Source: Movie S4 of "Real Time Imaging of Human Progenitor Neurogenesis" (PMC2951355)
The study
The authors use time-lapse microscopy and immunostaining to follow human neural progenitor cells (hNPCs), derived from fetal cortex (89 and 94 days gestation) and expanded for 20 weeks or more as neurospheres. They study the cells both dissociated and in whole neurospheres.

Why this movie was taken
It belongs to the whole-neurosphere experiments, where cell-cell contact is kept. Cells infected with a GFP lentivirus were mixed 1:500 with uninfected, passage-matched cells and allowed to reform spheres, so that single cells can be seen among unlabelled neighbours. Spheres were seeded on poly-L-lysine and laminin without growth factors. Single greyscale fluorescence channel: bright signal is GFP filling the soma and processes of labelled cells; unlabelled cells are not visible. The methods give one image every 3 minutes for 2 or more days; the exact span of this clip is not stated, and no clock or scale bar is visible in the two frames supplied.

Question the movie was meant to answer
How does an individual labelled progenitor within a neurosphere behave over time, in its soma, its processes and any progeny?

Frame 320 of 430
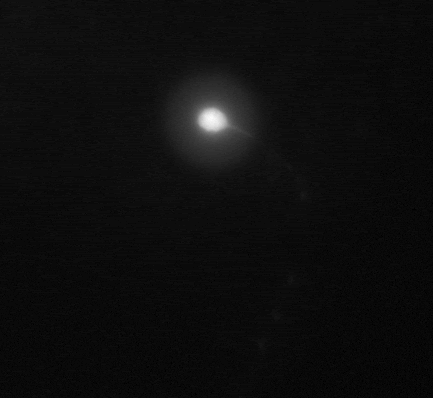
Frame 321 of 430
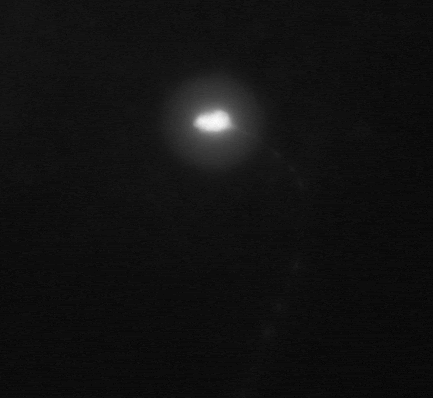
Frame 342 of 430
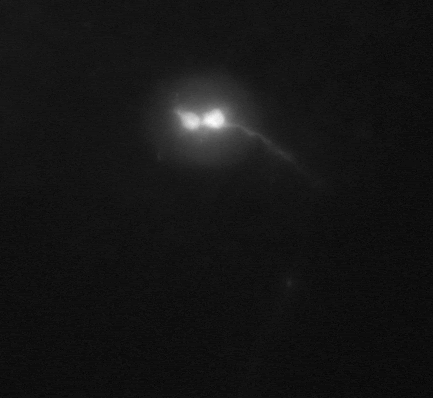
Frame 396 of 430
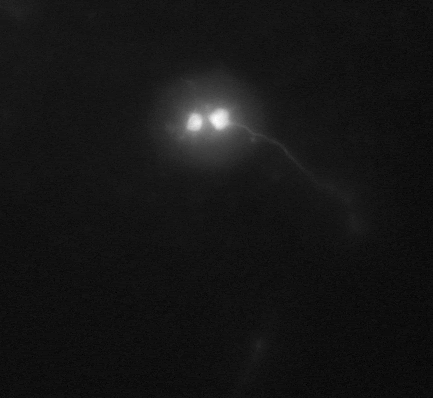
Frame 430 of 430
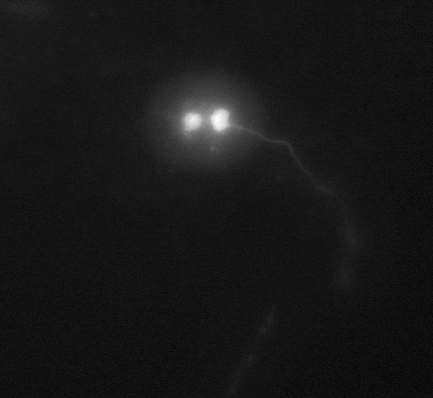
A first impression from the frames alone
The far fibre outlives division, reverses its flow and may behave as a detached, nucleus-free fragment. Seen: beads move inward until the cleft forms. Afterwards a spot forms on the same path and moves away from the daughters, fast at first and then slowly, through about frame 405. The stretch past the bend is dark, and the daughter's tip grows elsewhere. By 417 a second spot lies nearer the soma on the same thread. Known: in human fetal radial glia, the thinned fibre refills in one daughter. Inference: here the far part may have been cut off, with the spot as a retraction bulb pulled toward a distant anchor, yet with transport or regrowth continuing for hours without a nucleus. Signal reappearing toward the soma is hardest to explain by simple recoil. Loss of such a piece would mean a daughter inherits only part of the fibre.

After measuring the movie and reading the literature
Outer part of fibre not refilled after division
In one dividing human brain progenitor, one daughter visibly refilled only the near part of the mother's long fibre, while the far part stayed lit for over five hours and its contents gathered into a swelling that moved outward, with a very faint thread left behind it.

This rests on one cell, one division. Whether the far fibre was cut from the daughter could not be tested: that needs photobleaching, a membrane label or a wider field.

A radial-glia-like human progenitor with one long fibre rounds up and divides at about frame 321. Before cleavage the fibre thins and beads run toward the soma; the kymograph shows them stalling as the cleft forms. A spot then gathers on the same path and travels away from the daughters, from arc 122 px at frame 331 to about 234 px at frame 406, quickly and then in slow, uneven steps. A second spot appears nearer the soma by frames 411-415. The printed figure of this cell fits 3 minutes per frame, so the far part persists over five hours.

The interpretation needs narrowing. The stretch behind the spot is not empty. Averages show a thread of about one grey level running back toward the bend, well above controls in frames 344-380 and absent before the fibre grew there. After frame 400 it is marginal nearest the bend and fails its control once. So neither a clean break nor a lasting open link is shown.

As the spot passes, the stretch behind loses 1546 units and the next gains 1536: existing contents were swept along, as in a retraction bulb. When the second spot appears, gains and losses again nearly balance, so this signal nearer the soma needs no regrowth. Against simple sweeping, the total rises about 30% between frames 355 and 406; inflow over the field edge or an optical change could explain it.

Meanwhile the daughter refills the old fibre only to the bend and extends a new tip elsewhere. My preferred account, inferred, is partial inheritance with outward retraction of the far cytoplasm. A continuous fibre carrying a varicosity remains the main rival.

The paper describes cytoplasmic evacuation and a daughter that keeps the parent process. Fig 5H prints the separate far segment without comment in the passages read. The nearest opened paper already shows human radial glial fibres thinning to varicosities and thickening again in one daughter; what is left as new is the unfilled far part and its outward flow. Nerve endings without a soma are also known to remodel. It repeats in 0 of 2 testable movies: in S5 the fibre refills or regrows with no stranded piece visible, and S3 shows none. It is a modest single case.

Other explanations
1. Continuous fibre with a travelling varicosity, still linked to the daughter (about 25%). For: the thread reaches close to the daughter's process in frames 344-380; thinned fibres with varicosities are known in human RG. Against: no visible refilling past the bend in 5.5 h, and the bulb's gain is matched by loss just behind it. Caution: integrated values there go negative late (arc 60-100, to -506), a background bias beside the bright new process, so small inflow could be hidden.
2. Truly severed, nucleus-free fragment with its own transport or growth (about 8%). For: it stays bright, redistributes both ways, total rises, and the thread is marginal late near the bend. Against: a thread is clear through about frame 400 and no clean gap is shown.
3. Another labelled cell's process (about 2%). Against: the far signal is continuous with the mother's fibre through division, and that fibre was seen growing along this path in frames 55-160 (supplied sheets). Off-field contact remains possible.
4. Artefact (<2%). The path was blank before the fibre grew, there are no duplicate frames, and the daughters' centroid stays within about 8 px after frame 331.

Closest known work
Nearest: PMC5290330 (opened, passages): human RG fibres thin at mitosis to intermittent varicosities and thicken in one daughter; NE cells fully retract and both daughters regrow with growth cones. Same: beading, thin thread, refilling by one daughter. Left as new: a far part left unfilled whose contents move outward (one cell).
PMC7822038 (opened, passages): review; the basal process is inherited by the progenitor daughter, swellings hold trans-Golgi proteins and nucleate microtubules. Differs: no partial inheritance in the passages read.
PMC2048966 (opened, passages): nerve terminals cut from their somas remodel and retract within hours; it cites Shaw and Bray 1977, 'Movement and extension of isolated growth cones' (title only, not opened). Same: soma-independent process remodelling. Differs: injury, neurons, not mitosis.
PMC7467727 (opened, one passage): shorter oRG fibres after mTOR inhibition; not at mitosis.
Searches 25-28 and 33-35 listed no paper on partial fibre loss at RG division; they cover titles and abstracts of open papers only.

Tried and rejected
Clean gap: rejected for frames 344-400, unresolved later near the bend. Per-row peak test dropped because taking a maximum inflates its z values. Second spot as supply from the daughter: not needed, since gain and loss nearly balance. Duplicated frames: none. Repeat in S3 or S5: not seen, though S5's compressed display could hide a faint piece. Micron speeds not given: Fig 5's legend states no scale-bar length.

